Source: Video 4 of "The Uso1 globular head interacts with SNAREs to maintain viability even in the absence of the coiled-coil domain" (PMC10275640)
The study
The authors use genetics, live imaging and biochemistry in Aspergillus nidulans to ask what Uso1 (the fungal homolog of p115, traditionally regarded as a coiled-coil tether for ER-derived vesicles) does between the ER and the Golgi, and how it relates to the GTPase RAB1 and to SNAREs.

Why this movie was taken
It is part of the basic description of where Uso1 is in living hyphae. Uso1 is tagged with GFP at its own gene; the grey-scale signal is Uso1-GFP fluorescence, the only marker. The view is a small, highly magnified, visibly pixelated region of a hypha, in one panel with black side borders, chosen by the authors to follow one Uso1-GFP structure, which the caption calls a cisterna. Such series were wide-field, of a middle focal plane only (no z-stack), at 2 frames per second. The caption says 96 frames; the printed clock runs from 0.0 to 45.0 s in the usable frames. Scale bar 1 µm.

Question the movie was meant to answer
How does the Uso1-GFP signal at a single structure behave over time, in brightness, position and duration?

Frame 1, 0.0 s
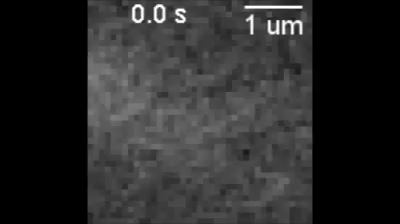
Uso1 works at the ER–Golgi boundary of this hypha, where COPII vesicles from the ER deliver newly made secretory and membrane proteins. In *A. nidulans* the Golgi is not one stack: its cisternae are unstacked and resolvable one by one (PMC5880334), scattered through the cytoplasm. In budding yeast, such cisternae mature over a few minutes, with early proteins, including the RAB1 homolog Ypt1, giving way gradually to later ones (PMC10950332). Uso1, a long coiled-coil dimer with globular heads, has no membrane anchor, so it must be recruited from the cytosol. In the classical model, RAB1 recruits it to capture vesicles before SNAREs such as Sed5, Bos1, Bet1 and Sec22 drive fusion. Following GFP at one site therefore asks whether Uso1 is a permanent resident of a cisterna or occupies it for only one stage.

At present no cisterna here carries a distinct concentration of Uso1. The GFP is a weak, uneven haze, somewhat stronger toward one side, and its small light and dark patches are no more than noise. The haze probably combines cytosolic Uso1, autofluorescence and blur from structures outside this single focal plane. Either the cisterna has not yet recruited detectable Uso1, or it lies out of focus; this frame cannot distinguish them.

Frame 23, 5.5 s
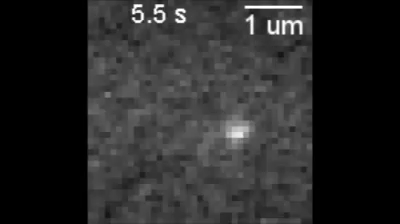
Uso1 is now concentrated on one small structure, presumably the cisterna the authors followed. A compact spot about 0.4 µm across, close to the resolution limit, stands well above the haze, so many Uso1 molecules are probably held on one membrane. It condenses in steps: weak, broad patches lie nearby from about 2 s, a blurred, elongated patch about 0.8 µm long occupies the site at 5.0 s, and the compact spot is there half a second later.

Two processes could produce this. RAB1 on an early cisterna could recruit Uso1 from the cytosol, perhaps cooperatively as its partners accumulate. Alternatively, a cisterna already carrying Uso1 could drift into the focal plane. The total light around the site changes little between 4.5 and 5.5 s while its peak rises about two and a half times, so much the same amount of Uso1 becomes sharper rather than more abundant. In budding yeast, early Golgi proteins also replace one another gradually, over tens of seconds (PMC10950332). Movement into focus is therefore the likelier cause, and the spot's onset is not the start of Uso1 recruitment.

At 1.0–1.5 s a separate Uso1 patch sharpens at the edge of the view, then fades by 2.0 s: another cisterna, probably passing through focus or out of the region.

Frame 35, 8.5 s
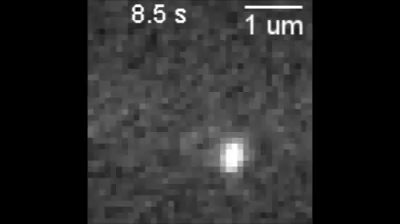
A second Uso1-bearing structure closes in on the cisterna, and their signals become one brighter spot. The main structure first shifts about 0.4 µm to one side by 7.0 s, then turns back. The second is already visible as a faint patch about 0.9–1 µm away at 7.0 s, sharpens at 7.5 s when it is about 0.65 µm away, and at 8.0 s makes one lobe of a drawn-out signal whose two parts are about 0.4 µm apart. By 8.5 s a single compact, very bright spot remains, roughly 0.5 µm from where the main one was at 7.5 s.

The main spot broadens and looks dimmer at 7.5 s, but its total light is about the same as at 7.0 s, so Uso1 was not lost and regained. The two structures carry similar amounts of signal at 7.5 s, and the final spot holds slightly more than their sum. Their coming together therefore explains most of the jump, with improving focus or some recruitment from the cytosol perhaps adding the rest.

The two membranes may have fused, or they may only lie closer than the microscope can resolve, one beside or above the other. Both moves are short and reversing, more like local wandering than a sustained motor-driven run.

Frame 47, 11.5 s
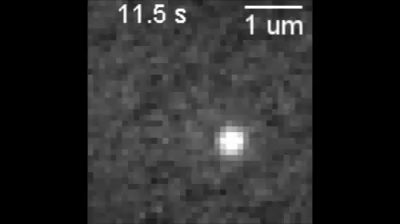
The cisterna has entered a steadier phase, holding a high load of Uso1 for at least three seconds while moving only locally. It stays compact and bright in every frame and wanders within about 0.3 µm, shifting one way, back, then about 0.3 µm in the last half second. That confinement fits a membrane jostled in crowded cytoplasm or loosely held, perhaps near an ER exit site, though the ER is unlabelled here.

Sustained signal does not mean the same Uso1 molecules stay bound. As a peripheral protein held by RAB1 and other partners, Uso1 may be exchanging with the cytosol throughout, with binding and release in balance; a steady GFP signal cannot show such turnover. Because the spot's centre is saturated, slow further loading is also hard to see.

The fainter structure does not separate again, and the spot keeps about the total light that the two carried together. That favours two membranes that joined or stayed side by side over one that simply left focus, though it does not prove fusion.

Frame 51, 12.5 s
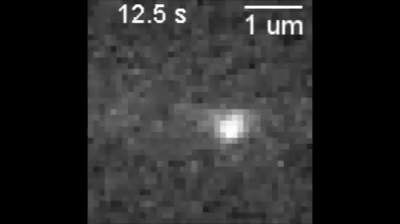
The cisterna keeps its Uso1 through an abrupt move and a change of shape. At 12.0 s the signal is stretched to about 0.6 µm along the path and its core is dimmer, though its total light is unchanged. By 12.5 s the core is bright again, about 0.25 µm from where it was at 11.5 s, but it is still wider than before, with a weak rim drawn out to one side.

The simplest explanation of the first stretch is that the cisterna moved during the exposure and its light was smeared along the path. The extension at 12.5 s lies across the path, so motion blur alone does not explain it. The membrane could have tilted or briefly extended, or two closely spaced Uso1-bearing elements could be shifting relative to each other; at this resolution these look alike. The quick return of a bright core with no loss of total light makes wholesale release and re-recruitment of Uso1 unlikely.

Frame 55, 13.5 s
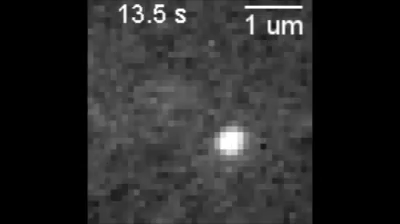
The cisterna still holds its full visible load of Uso1, now about eight seconds after the spot first appeared, while it moves back to where it was two seconds ago. It covers about 0.15 µm in each half second, nearly 0.3 µm in total, and by 13.5 s it lies within a few hundredths of a micrometre of its 11.5 s position. An out-and-back excursion at about 0.3 µm/s looks more like a tethered membrane, or one jostled in crowded cytoplasm, than a motor-driven run.

The spot also becomes rounder and its saturated core larger, mostly by 13.0 s. Uso1 could be adding to the membrane, but the end of the stretching or better focus would also concentrate the same light. The quick return to a single compact spot supports the view that the stretching was movement or a brief change of shape, and gives no sign that the cisterna divided or shed Uso1. Release of Uso1, expected if it marks only one stage of maturation, has not visibly begun.

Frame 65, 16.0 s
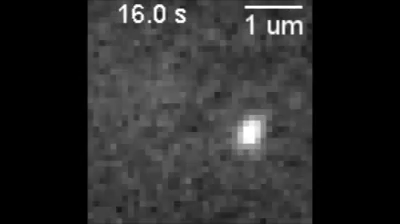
The cisterna alternates between near-rest and short displacements without losing its Uso1 coat outright. The slow one-way creep did not continue: until 15.0 s it stays within about 0.1 µm, bright and compact, as if briefly tethered or confined by crowded cytoplasm. It then shifts about 0.4 µm in one second.

At 15.5 s the Uso1 signal is drawn out to roughly 0.6 µm, obliquely from near the old site and broadly along the direction of travel, then shortens by 16.0 s. This repeats the 12.0 s pattern and again fits motion during the exposure, although a membrane briefly pulled into an elongated shape would look similar. A passing motor pull or release from a tether could drive the step; neither is visible.

The bright core is now smaller than at 15.0 s. Uso1 may be starting to leave, but a slight focus change or residual motion could explain it. About 10.5 s after the spot appeared, sustained release is not established.

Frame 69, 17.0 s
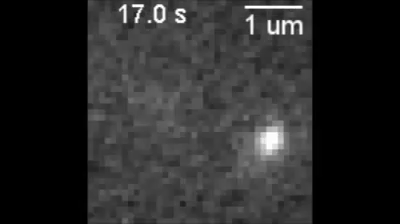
The cisterna moves further out while keeping its Uso1, about 11.5 s after the bright spot appeared. It moves only about 0.1 µm by 16.5 s, then roughly 0.3 µm in the next half second. Together with the step after 15.0 s this carries it about 0.65 µm away in two seconds, its largest excursion so far. The last step averages about 0.6 µm/s, but a faster, brief pull followed by a pause would look the same, so neither motor action nor release from a tether is excluded.

The core of the Uso1 spot stays compact after this step, unlike at 12.0 and 15.5 s. The move may have fallen mostly between exposures. Otherwise, the earlier stretching included a real change of membrane shape.

The bright core is only slightly smaller than at 16.0 s and the total light is no lower, so sustained Uso1 release is still not evident. A faint haze lies behind the cisterna at 17.0 s, on the side it came from. It could be out-of-focus Uso1-bearing membrane, a little material left behind, or a compression remnant; one frame of weak signal does not establish shedding.

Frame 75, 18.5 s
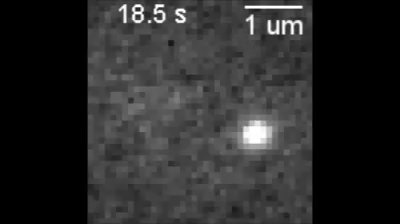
The cisterna remains heavily loaded with Uso1 about 13 s after the bright spot appeared, and it has turned back after its last step. It barely moves until 17.5 s, then travels about 0.15 µm in each of the next two half seconds, partly back toward the side it came from. A pause and slow return fit a membrane wandering within crowded cytoplasm or pulled back by a loose tether, perhaps to the ER. They give little support to sustained motor transport, although a brief motor pull could still have caused the earlier step.

The bright core grows again between 17.5 and 18.5 s, so its smaller size at 16.0–17.0 s was probably not the start of Uso1 release. Refocusing is the simplest explanation, but some net recruitment could contribute, and the saturated centre hides how much. The haze beside the cisterna at 17.0 s is gone by 17.5 s, which weakens the idea that it left a lasting Uso1-bearing fragment behind.

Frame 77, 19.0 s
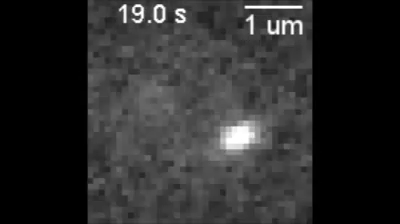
The cisterna speeds up on its way back, with its Uso1 still in place, about 13.5 s after the bright spot appeared. It moves about 0.3 µm in this half second, roughly twice the distance covered in each of the two before it and in much the same direction, so it has travelled about 0.55 µm in 1.5 s. That is the longest continued movement back so far and averages about 0.4 µm/s. A motor pull is therefore possible, but the movement returns the cisterna toward the site it left after 15.0 s, which a recoiling tether would explain equally well; a chance jostle also remains possible.

The Uso1 signal is slightly elongated and tilted, with a dim edge around it. As at 12.0 and 15.5 s, motion during the exposure is the simplest cause, but the tilt does not match the path exactly, so the membrane may also have turned or stretched. The saturated core stays about as large as before, and no separate spot remains behind, giving no sign of net Uso1 release or division.

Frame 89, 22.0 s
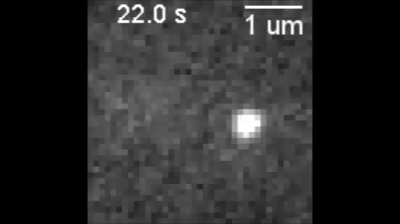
The cisterna still carries a heavy Uso1 load about 16.5 s after the bright spot appeared, and its movement back ends close to where its excursion began. By 19.5 s it has moved a little further the same way and lies about 0.1 µm from its 15.0 s position, after roughly 0.65 µm out and 0.65 µm back. It then stays within roughly 0.2 µm, shifting to and fro, before moving out again by about 0.4 µm between 21.0 and 22.0 s. Returning to the same small area favours confinement or a loose tether over long-range motor transport, though a brief pull could have caused single steps.

The Uso1 signal lengthens at 20.0–20.5 s, rounds up, tilts along the path at 21.5 s, and is compact again at 22.0 s. This fits jostling during exposures, although brief membrane deformation is possible.

The smaller core around 20.0–20.5 s recovers, so it does not mark net release. Binding must still keep pace with any loss or bleaching closely enough to saturate the centre, but moderate net change could be hidden.

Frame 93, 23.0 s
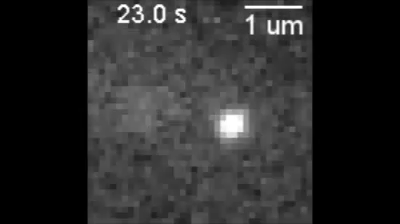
The cisterna keeps its Uso1 about 17.5 s after the bright spot appeared, and it turns back again. After the move out that ended at 22.0 s, it retreats roughly 0.2 µm by 22.5 s and about 0.1 µm more in the next half second, on a slightly different heading, covering most of the distance it had gone sideways. Repeated out-and-back movement fits a membrane nudged through crowded cytoplasm or held by a loose tether better than a sustained motor run.

The saturated core shrinks at 22.5 s and largely recovers by 23.0 s. As with earlier brief dips, motion or a small focus change explains this more readily than Uso1 leaving and rebinding within half a second; sustained release is still not visible.

About 1.5 µm away, the broad weak haze looks slightly more distinct at 23.0 s. It could be another Uso1-bearing cisterna out of focus, but the change is near the background flicker and does not show recruitment there.

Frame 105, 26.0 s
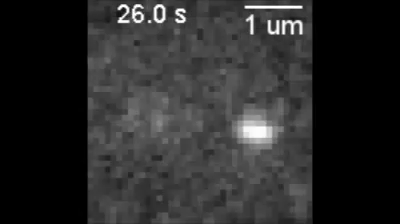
The cisterna still carries a heavy Uso1 load about 20.5 s after the bright spot appeared, and it alternates between rest and stepping. It stays within roughly 0.1 µm until 24.5 s, moves about 0.2 µm by 25.0 s, pauses, then moves about 0.3 µm by 26.0 s. The two steps share a general direction, so a motor pulling intermittently is somewhat more plausible than before. The pauses and short distances still fit a loose tether or cytoplasmic jostling.

Uso1 fills a large saturated core through 25.5 s, then appears flattened and drawn out mainly along the path at 26.0 s, with a smaller core. Motion during the exposure probably contributes, though tilt, defocus or brief membrane deformation could add to it. Since earlier dips recovered, this one frame does not show Uso1 release.

The distant haze briefly sharpens into a weak patch at 24.5–25.0 s, about 1.4 µm away, which modestly supports an out-of-focus Uso1-bearing membrane there. It fades again without building up, so recruitment is not shown.

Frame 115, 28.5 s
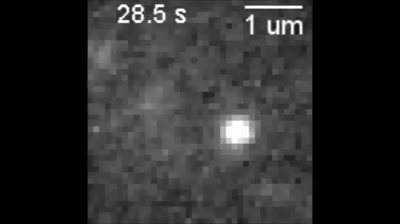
The cisterna regains a compact, full Uso1 signal, so the smaller core at 26.0 s was not the start of release, about 23 s after the bright spot appeared. Through 27.0 s the signal stays elongated while its long axis tilts progressively, although the cisterna moves only about 0.1 µm per half second. That modest displacement makes motion blur alone less convincing than for earlier stretched frames: a flattened or briefly extended membrane may be turning. To-and-fro motion during exposures, or two unresolved Uso1-bearing elements, could look similar.

The cisterna is rounder by 27.5 s, nearly still at 28.0 s, then shifts about 0.25 µm. Uso1 fills a large saturated core throughout this pause and step, so its retention does not depend on the membrane being at rest.

The weak patch about 1.5 µm away persists, and another near 2.7 µm becomes more distinct at 28.5 s. They may be other Uso1-bearing cisternae out of focus; recruitment there remains unproven.

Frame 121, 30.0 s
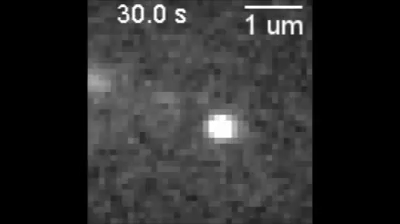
The main cisterna keeps its full Uso1 signal about 24.5 s after the bright spot appeared, so release is still not evident. Its strongly lit area is now about a quarter larger than at 8.5–12 s, and its estimated total light about a fifth higher, after a slow rise through many dips. The spot is no narrower than before, and bleaching should have dimmed it, so net loading of Uso1 is a fair guess; a slow focus change or an unresolved neighbour could contribute. The cisterna is almost still until 29.0 s, then moves about 0.15 µm in each of the next two half seconds.

The more distant patch now looks like a genuine second Uso1-bearing structure. It shifts coherently by about 0.5 µm over the interval, fastest at first, and stands out more strongly from 29.5 s. It may be recruiting Uso1, but rising into focus while moving is at least as likely, and it lies partly cut off at the edge of the view. The two structures move in different directions, which argues against drift of the whole hypha and for local forces on each membrane. The nearer weak patch only fluctuates.

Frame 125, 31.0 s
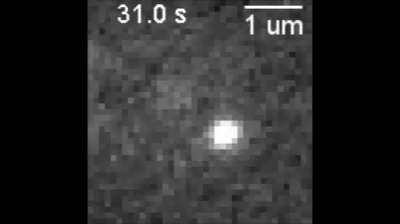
The main cisterna retains its heavy Uso1 load about 25.5 s after the bright spot appeared, slowing to less than 0.1 µm per half second. Its signal flattens slightly at 30.5 s and is rounder again at 31.0 s, with a large saturated core. Uso1 therefore shows no sustained release, and this slow creep gives no sign of motor transport.

The second Uso1-bearing structure has largely disappeared: only a narrow, dim strip remains at the edge of the view at 30.5 s, and little more than haze by 31.0 s. It probably moved out of the cropped region or focal plane. Rapid Uso1 release cannot be excluded, but a structure already moving and partly cut off gives no reliable measure of residence time. Its brief brightening now looks even less like evidence of recruitment.

The nearer patch is broad and slightly clearer at 31.0 s, about 1.1 µm from the main cisterna. It may be defocused Uso1-bearing membrane, but remains close to background flicker.

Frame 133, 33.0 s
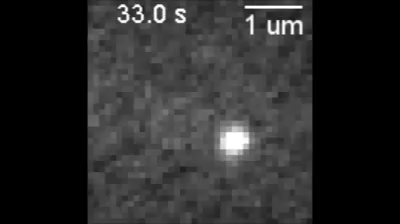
The main cisterna keeps its Uso1 through another quiet phase, now about 27.5 s after the bright spot appeared. It moves only about 0.1 µm or less per half second, first slightly one way, then back and onward, for a net shift of roughly 0.2 µm. This small reversal and slow creep fit a membrane jostled or loosely held in the cytoplasm, and nothing here calls for a motor.

The Uso1 signal stays compact and its core saturated, with only slight changes in outline. The membrane therefore seems to be in a lasting Uso1-bound state, rather than receiving Uso1 in a brief pulse, although gradual loss could still be hidden by the saturation.

At 32.0–32.5 s a very faint tail reaches a few tenths of a micrometre from the cisterna, and only a trace remains at 33.0 s. It could be a short tubule or defocused membrane, but is too close to background flicker to show budding.

The nearer weak patch spreads into haze by 33.0 s, so recruitment there is still unsupported.

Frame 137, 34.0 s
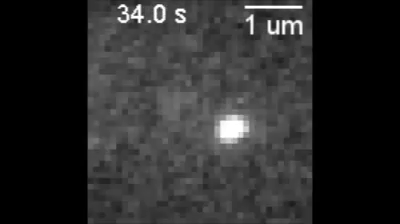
The main cisterna keeps its heavy Uso1 load about 28.5 s after the bright spot appeared, as the quiet phase gives way to a small step. It is almost still until 33.5 s, then moves about 0.15–0.2 µm in the next half second. One short step after a pause again fits a slipping loose tether, a jostle or a brief motor pull, and does not favour any of them.

The saturated core is at least as large after the step, so Uso1 shows no net release. At 34.0 s the signal is slightly wider across the path than along it, the opposite of what motion blur would give. The membrane may have turned or flattened, but the difference is close to one camera pixel.

The faint tail seen earlier does not develop into a separate structure, leaving budding unsupported. The nearer weak patch is slightly clearer again, about 1.1 µm away, but this fits its earlier fluctuations and does not show recruitment.

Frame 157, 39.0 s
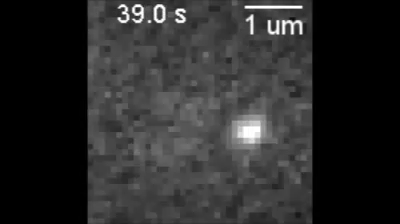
The main cisterna stays loosely confined for another four seconds while its Uso1 signal begins a slow decline. Until 38.0 s it remains within about 0.2 µm, creeping one way and then back, at only about 0.1 µm per second on average. Over the same time its strongly lit area shrinks by about a fifth and its estimated total light by roughly 10–15%, although it is hardly moving and the spot grows no wider. Unlike the earlier dips, this decline runs through successive frames and motion does not explain it. Uso1 may be starting to leave as the membrane matures; bleaching or a slow focus change could also contribute.

The cisterna then moves nearly 0.4 µm by 39.0 s, partly reversing direction. At 39.0 s, about 33.5 s after the bright spot appeared, the saturated core is smaller still and the whole signal is weaker. Motion or focus may add to this last drop, so only continued fading in a compact spot would make release convincing.

A weak patch at the edge of the view from 37.5 to 38.5 s could be the second Uso1-bearing structure returning; it is gone by 39.0 s, so it gives no measure of recruitment or release.

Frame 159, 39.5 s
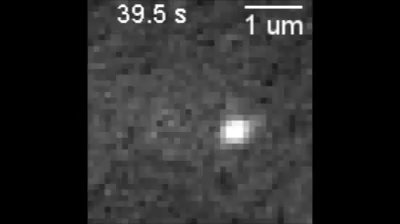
The main cisterna still holds a dense Uso1 load about 34 s after the bright spot appeared, and it steps back the way it came. It moves about 0.25 µm in this half second, averaging near 0.5 µm/s and undoing much of its last move. A recoiling tether or a jostle fits this reversal more simply than a motor run.

Its Uso1 signal draws back into a compact spot with a larger, more uniformly saturated core, so part of the drop at 39.0 s was probably motion or defocus. The recovery is incomplete, however: the strongly lit area is back only to about its 38.5 s value, and total light remains below that of 34–35 s. The slow decline since then has not been reversed, which leaves gradual Uso1 loss, bleaching and slow defocus all open.

A weak shoulder remains on the side the cisterna came from. Light collected early in the exposure, before the step was complete, would explain it. A trailing bit of membrane is possible, but no separate Uso1-bearing structure is left behind.

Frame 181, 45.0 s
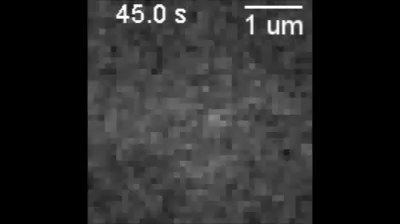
The cisterna's compact Uso1 spot disappears within about 1.5 s, the first loss that does not recover, and the way it goes points mainly to the membrane leaving focus. Through 42.0 s it only wanders, and its core refills at 40.0 s, shrinks at 41.0 s and partly refills again. At 42.5 and 43.0 s a dim core sits in a broad halo, by 43.5 s only haze remains, and at 45.0 s a weak patch nearby barely exceeds the background.

From 42.0 to 43.0 s the central brightness falls by about half while the light over the surrounding 1.2 µm stays nearly constant. Simple release should dim a spot without widening it, so the same Uso1 signal is first being spread, as expected when a membrane moves out of the focal plane; the spread light then fades over the next 1.5 s. Release may accompany this, with RAB1 or other partners ceasing to hold Uso1 as the membrane matures, but the frames do not require it. Bleaching alone would be more gradual.

The spot was visible for about 37 s. The slow decline since about 34 s still allows gradual Uso1 loss from a maturing early cisterna, but the abrupt ends look like focal crossings, so the true residence could be longer. Without a z-stack or a later Golgi marker, maturation remains an inference.

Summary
Uso1 has no membrane anchor, so it must be recruited from the cytosol to early Golgi membranes. There it is traditionally thought to tether ER-derived vesicles, with RAB1 as its recruiter, before SNARE-driven fusion. In budding yeast, Golgi cisternae mature over a few minutes, gradually exchanging early proteins, including the RAB1 homolog Ypt1, for later ones (PMC10950332).

At 0.0 s no membrane here held a distinct Uso1 concentration. A blurred patch at 4.5–5.0 s condensed into a compact spot by 5.5 s with little change in total light. A second Uso1-bearing structure approached from 7.0 s, and by 8.5 s one spot held about the light of both. From then until about 42 s the cisterna kept a heavy Uso1 load through brief dips. Beneath those dips the signal rose slowly, by roughly a fifth, to about 28–34 s, then declined slowly. The cisterna wandered out and back without a sustained directed run. At 42.5–43.0 s the spot widened into a halo with nearly the same total light, and by 43.5 s only haze remained; it had not returned by 45.0 s. Both abrupt ends are therefore best explained by movement through the focal plane. The slow rise and fall between them would fit Uso1 loading and then beginning to leave, but is modest.

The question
Partly answered. Uso1 occupied one compact structure for about 37 s, from 5.5 s to about 43 s, as a minimum. Its signal was high but fluctuating in between (13.5, 22.0 and 31.0 s). Its position stayed within an area of about 0.9 by 0.6 µm after 8.5 s, and its spread stopped growing after about 3 s. The frames at 0.0 and 45.0 s show the site without it. That is compatible with transient residence on a maturing cisterna, but the movie does not settle true residence time or loading kinetics: there is one focal plane, the centre is saturated, and both the onset and the halo at 43.0 s look like focus changes. With no second marker, it cannot show what the membrane became.

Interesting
1. The cisterna seems confined: at 31.0 s it lay only about 0.2 µm from its 13.5 s position, after an excursion to about 0.7 µm at 17.0 s and a return by 19.5 s. It may be held near an ER exit site, or simply hemmed in by cytoplasm. Fairly sure of the confinement, unsure of the cause. Test: track it in 3D with a COPII marker, with and without microtubule or actin depolymerisation.

2. A second Uso1 structure came within about 0.4 µm at 8.0 s and did not separate again, and the light of the two roughly added up in the bright spot at 8.5 s. Two early membranes may have fused, a possible role for Uso1 in joining like membranes, or they may have stayed side by side. Moderately sure that they came together, low confidence in fusion. Test: fast, two-colour super-resolution z-stacks, and a conditional SNARE mutant.

3. The elongated signal turned between about 26 and 27 s with little displacement. Uso1 may coat a flattened or briefly extended membrane, or two unresolved elements such as those that met at 8 s. Low confidence. Test: shorter exposures with an early Golgi membrane marker, and correlative electron microscopy.

